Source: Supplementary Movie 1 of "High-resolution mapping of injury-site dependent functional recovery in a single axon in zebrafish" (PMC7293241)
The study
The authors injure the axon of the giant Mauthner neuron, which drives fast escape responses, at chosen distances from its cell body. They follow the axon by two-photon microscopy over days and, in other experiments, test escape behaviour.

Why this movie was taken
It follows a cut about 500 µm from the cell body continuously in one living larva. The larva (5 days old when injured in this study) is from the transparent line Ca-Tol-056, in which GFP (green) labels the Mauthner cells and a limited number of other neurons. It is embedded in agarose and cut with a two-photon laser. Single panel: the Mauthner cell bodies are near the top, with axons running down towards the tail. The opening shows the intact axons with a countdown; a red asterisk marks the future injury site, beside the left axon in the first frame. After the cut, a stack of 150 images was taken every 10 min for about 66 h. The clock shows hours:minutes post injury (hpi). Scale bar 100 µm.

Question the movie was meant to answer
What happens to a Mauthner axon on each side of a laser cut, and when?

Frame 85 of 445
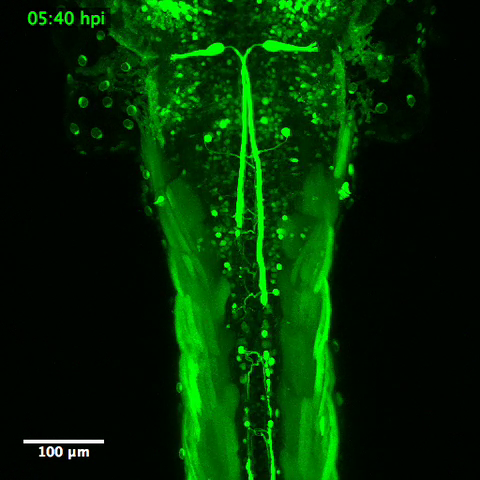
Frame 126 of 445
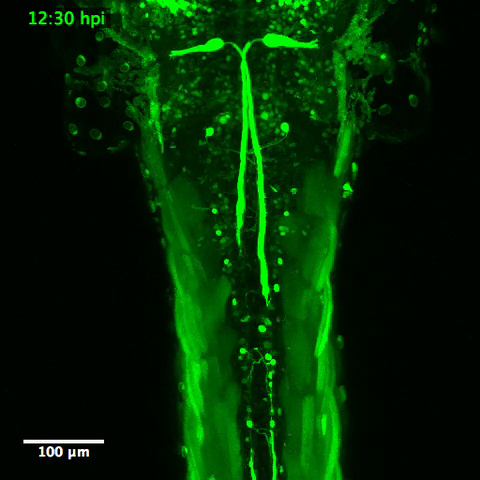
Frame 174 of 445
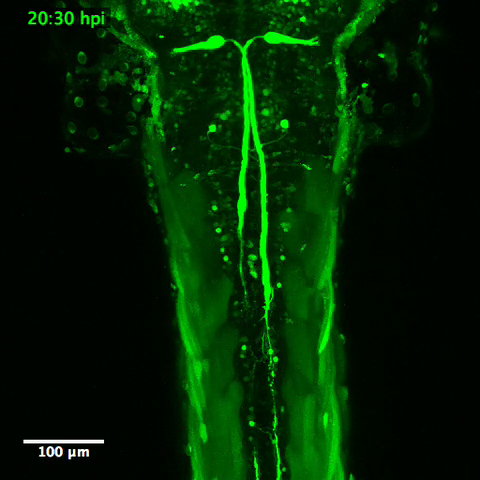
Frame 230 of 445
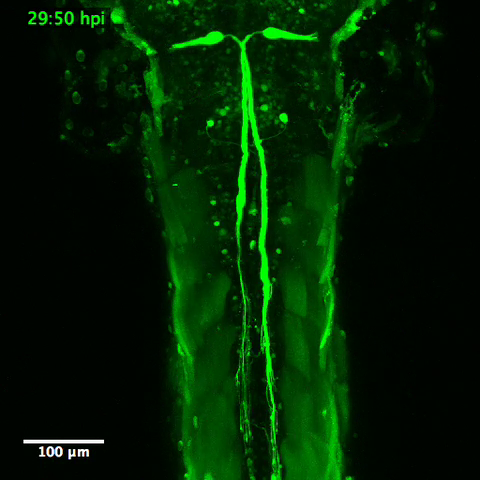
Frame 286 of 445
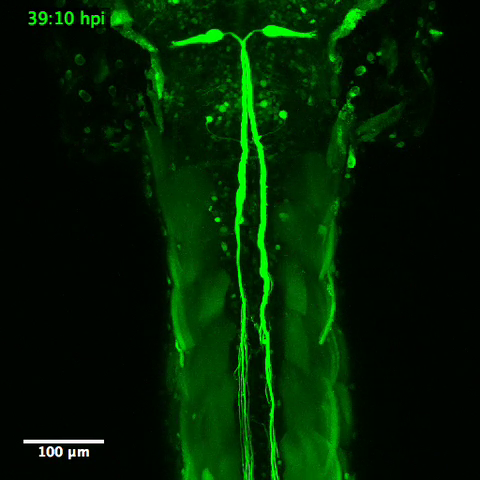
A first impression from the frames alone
The partner regrows along a surviving row of old-axon remnants, while the marked axon regrows through a path cleared early and fans out. The partner's nearest distal stretch persists as aligned beads for about 20 h, and its splayed sprouts converge on that line before one becomes a cable. The marked axon's equivalent stretch had largely vanished within the first hour, and there the new growth spreads into parallel branches. Inference: remnants, or a myelin or basal-lamina tube around them, may funnel growth into one path. That would link the speed of early distal collapse to final architecture, a connection the notes do not make.

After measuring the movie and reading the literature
Two cut nerve fibres regrow with different shapes
In the one fish larva filmed, the cut giant nerve fibre that still had a line of old fragments ahead of it regrew as a few tight strands that became a single cable, while its partner with an emptier path regrew and stayed a looser bundle, but one pair of fibres cannot show that the fragments did the steering.

The cause proposed by the first reader cannot be tested in this movie: it has one pair of axons in one larva, one colour and no depth. What can be checked is whether remnants and final shape go together, and how the shapes arise.

The association is there. Within 30 min of the cut the marked (left) axon's distal stretch is mostly gone; the partner's (right) becomes a bead row that lasts until growth arrives. At 19 h the right path is 80% occupied at rows 335-380 and the left 16%. Timed from arrival of the growing front, the left carries more strands than the right at 1-3 h in 3 of 3 row windows (2.5-2.75 against 1.3-2.0), and at 30-40 h the right is single in 3 of 3 while the left keeps 2.0-2.5. This went against my first reading, that the two sides start alike and differ only by late pruning. The right is also nearer its old line.

The description needs narrowing. The right does not enter as one fibre: 26-74% of samples hold two or more strands at 1-3 h, and two medial sprouts run beside the line and persist as stubs to about 40 h. It becomes one cable only over the next 20-40 h, not by frame 203. Some bright beads are probably neuron cell bodies.

Mechanism is open. Remnant density along the right path does not clearly order strand number over three windows. On the left, the zone emptied by stump die-back is re-crossed by one strand, and splitting begins around and beyond the lesion, so an emptied path alone is not enough. Front speeds are similar, about 19 and 22 µm/h, the latter from only six rows. The left stump also retracted about 95 µm while the right hardly moved. Greater local injury on the left could therefore explain both its missing remnants and its loose bundle; I give this about 0.4, an unseen myelin or glial tube 0.3, the remnants themselves 0.15. Clipping hides strands on the right at mid times, but hardly at 30-40 h.

The paper mentions initial multiple sprouts and measures length; Figs 1, 3-6 and Supplementary Fig. 1 add nothing on strands or remnants. Multiple sprouting, correction and return to the old path are known for this axon (PMC6531543). What is left is a one-pair association. Several axon pairs with labelled myelin, and remnants cleared on one side, would decide it.

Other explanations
1. Right re-enters a surviving myelin or glial tube, left misses it (0.3). For: position on the old line, fewer strands from 1-3 h; larval M-axons are ensheathed by myelin and GFAP+ glia (PMC6531543), and empty sheaths outlive axons in mouse cortex (PMC12959408). Against: no sheath label; some right growth is off-line and multi-stranded; glial damage from laser cutting was minor in PMC6531543.
2. The remnants themselves funnel growth, as first proposed (0.15). For: denser on the right on arrival; early strand difference; the right window with more remnant signal (400-416) had fewer strands at 1-3 h (1.27) than the sparser one (386-400; 1.80). Against: the third window, also remnant-rich, had 1.96 (about 1.5 after subtracting the 0.42 excess baseline), so there is no clear ordering; two right sprouts ignored the line; some beads are likely somata. On the left, remnants at rows 440-463 did not reduce the count (2.4-2.6 at 40-48 h), but only 0.22 of rows were still occupied on arrival, so this is weak.
3. Right strands fasciculate on a persistent commissural neurite (0.1). For: one runs along the right path below about row 425. Against: a similar one near the left at rows 355-385 did not gather the left strands.
4. Saturation or optics make a right bundle look single (0.05). For: heavy clipping at mid times. Against: at 30-40 h almost all samples are unclipped and still give 1.0.

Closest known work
Nearest: PMC6531543 (opened). Larval zebrafish Mauthner axon, laser cut: multidirectional sprouting in 7 of 8, misdirected sprouts corrected over time through PHR, regrowth along the pre-lesional path, branches counted, distal stump often intact or partly fragmented at 17 h. Differs: in the passages read it does not relate distal remnants to final strand number. Left as new: only a one-pair association between early local loss and a lasting multi-strand bundle.
PMC8640457 (opened): adult goldfish Mauthner axons after crush, 1-7 parent branches and lasting sprouts lateral to the normal path; resembles the left axon, but adult and crush.
PMC3780720 (opened): lateral line nerve; Schwann cells needed for fasciculation and path-finding; acute degeneration at both cut ends; peripheral.
PMC12959408 (opened): myelin sheaths outlive axons in mouse cortex; no successful regeneration.
PMC6008306 (abstract only): pioneer axons make a path for followers.

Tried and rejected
My first reading, that both sides start with equal strand number and differ only by late consolidation, was rejected. It rested on equal movie frames (203-209, about 1.7-2.0 each), which compare different ages of growth; timed from front arrival with clipped rows excluded, the left has more strands at 1-3 h in 3 of 3 windows.
A claim that the right crosses an empty gap (rows 388-399, 8% occupied at threshold 90) was also dropped: at threshold 60 a dim line is counted there before the front arrives (0.93 per row).
Automatic front detection over all rows failed (r -0.29 and -0.39); only monotonic rows were used. Erasure of left cell bodies by the arriving axon was considered, but an off-path spot at row 298 also fades. Counts vary with threshold and focus between frames. Seven searches of titles and abstracts found no paper linking remnants to strand number in this axon.

